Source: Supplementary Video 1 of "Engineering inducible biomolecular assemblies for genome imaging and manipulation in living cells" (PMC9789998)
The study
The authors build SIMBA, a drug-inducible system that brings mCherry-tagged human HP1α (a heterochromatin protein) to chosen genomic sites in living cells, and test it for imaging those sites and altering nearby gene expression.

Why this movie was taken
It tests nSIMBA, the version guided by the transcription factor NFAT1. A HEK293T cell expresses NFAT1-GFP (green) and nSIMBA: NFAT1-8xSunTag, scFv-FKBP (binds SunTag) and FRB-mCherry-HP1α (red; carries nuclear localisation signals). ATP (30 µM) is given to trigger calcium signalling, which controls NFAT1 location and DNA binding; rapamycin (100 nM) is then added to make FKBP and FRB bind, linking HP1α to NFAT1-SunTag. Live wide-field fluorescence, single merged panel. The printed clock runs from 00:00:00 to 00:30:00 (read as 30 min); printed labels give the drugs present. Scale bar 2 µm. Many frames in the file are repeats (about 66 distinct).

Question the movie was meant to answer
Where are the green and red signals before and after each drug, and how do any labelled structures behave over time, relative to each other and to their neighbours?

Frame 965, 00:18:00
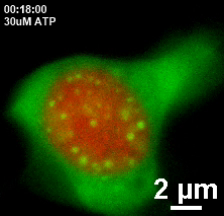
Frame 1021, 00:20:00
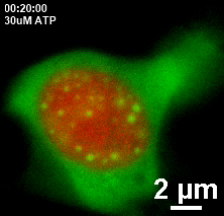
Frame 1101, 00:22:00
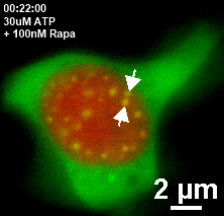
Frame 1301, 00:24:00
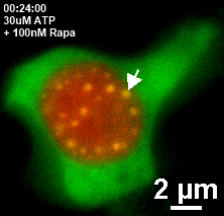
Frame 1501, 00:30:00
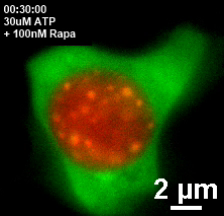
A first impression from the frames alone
Sites approach and appear to merge, but the approach begins before rapamycin. Frames: two neighbours stay about 1.1 µm apart to 18 min, then lie 0.8 µm apart at 20 min, 0.5 µm at 22 min, and appear as one focus at 24 min. That focus and another neighbour give a larger focus by 28 min, with about 1.5 times one partner's HP1α. The first closing step precedes the rapamycin label, so HP1α bridging cannot have started it. The first merged focus holds only about 60% of the pair's NFAT1-GFP, so one partner may have left focus. Inference: chromatin deformation or out-of-plane rolling could bring the sites together, with multivalent bridging perhaps only stabilising contact. A small site beside the focus at 30 min leaves incomplete fusion or re-separation open.

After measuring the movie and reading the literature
Two sites converge before rapamycin; cause unresolved
In the one cell filmed, two glowing spots in the nucleus start moving together before the drug meant to stick them together is added, so the drug-made assemblies did not start the approach, but a flat view every two minutes cannot tell a rolling nucleus from a spot that really moved, or overlap from fusion.

The decisive tests cannot be made with this material: there is no depth information, no control movie and one cell. My own test for nuclear rolling also weakened when repeated with a stricter null.

What is seen is narrow but sound. The movie holds 16 distinct images, two minutes apart. Two NFAT1 sites lie 1.09 µm apart at 16 min, 0.76 µm at 20 min, 0.59 µm at 22 min, and are unresolved at 24 min. Rapamycin was added at 21 min, and the HP1alpha panel at 20 min has no foci. So for 1 of the 2 convergences examined, HP1alpha bridging did not start the approach. The source authors cite this movie as fusion supporting phase separation; in what I read they do not discuss this order.

The cause is open. The whole pattern of sites turns by roughly 12 to 20 degrees between images, and a model with a depth component, fitted to 17 other sites, reproduces the pair's separations. But if each site simply wanders, a similar component appears often enough (p=0.10), gives nearly the same separations, and the fit leans on a few sites. Equally, one partner, B, moved at 18 to 20 min further from its prediction than 17 of 17 controls, though by 22 min it was no longer exceptional, and it was picked because it moved. Rolling and real local movement are about equally likely. Neither is unusual: other neighbours close by over 4 px in the same steps. Rolling alone predicts 8.9 px at 24 min, where one focus is seen, so a later contact helped by HP1alpha is possible, and untested.

Three of the reader's details do not hold. The first joint focus is not clearly short of NFAT1-GFP: 83 to 114% of the preceding pair, depending on the fit. The HP1alpha ratio is unstable and near clipping. The small site at 30 min need not mean re-separation: arrow-free Fig. 4d shows a second site beside the focus at 28 min, under the movie's own arrow. It is probably a third neighbour, though late matching is weak.

The nearest independent work found telomere condensates rarely meet unaided and judged their merging in three dimensions. What is left as new here is an order of events for one pair in one cell. It is a fair caution against reading this movie alone as proof of fusion, and no more.

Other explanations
1. True local chromatin movement of B before rapamycin (about 45%, level with rolling). For: at 20 min B's error exceeds 17 of 17 controls with affine and quadratic warps. Against: B was chosen because it moved, by 22 min it is not exceptional, and a shared third component can absorb it.
2. HP1alpha bridging starts the approach: about 2%; no red foci at 20 min, rapamycin at 21 min. Bridging contributing to 22->24 or 26->28: perhaps 30-40%, untested.
3. NFAT1-SunTag/scFv foci attract each other before rapamycin: about 3-5%; NFAT1-mCherry forms foci with ATP alone, but no test of attraction exists.
4. Wrong matching: about 10% for 20->22, more for 26->28. The 18->20 step is safest.
5. A partner leaving focus at 24 min: not excluded; weakened by green at 83-114% of the 22 min pair.

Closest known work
PMC9789998 (source, opened as above): reports the merging as fusion; leaves out that one approach precedes rapamycin. 
PMC8988007 (passages opened), nearest independent paper: telomere condensates rarely meet unaided (one potential event in 60 cells over 1 h) and coalesce when pulled together, judged in three dimensions; different system, has the 3D check missing here. 
PMC11574006 (passages opened): chromatin deformation makes nuclear bodies coalesce during confined migration; similar mechanical idea, different bodies and trigger. 
PMC7946874 (passages opened): DNA-bound repressor puncta fuse rarely; different protein and organism. 
Left as new: only the order of events for one pair in one cell. No paper on rolling mistaken for fusion was found (abstracts only).

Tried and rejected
Rolling as the demonstrated cause: my first submission gave it 65% from a p<0.002 shuffle; a random-walk null gives p=0.10, and dropping 3 of 17 sites largely removes the fit, so it is now about 45%. Rigid registration past 20 min. Prediction from 14-18 min alone (fails at rank 2 and 3). Affine or quadratic in-plane warp as full explanation: both keep A-B near 15-16 px. Conserved-intensity accounting (window-dependent). Re-separation at 30 min (replaced by the arrow-hidden neighbour). Rolling through 24 min.

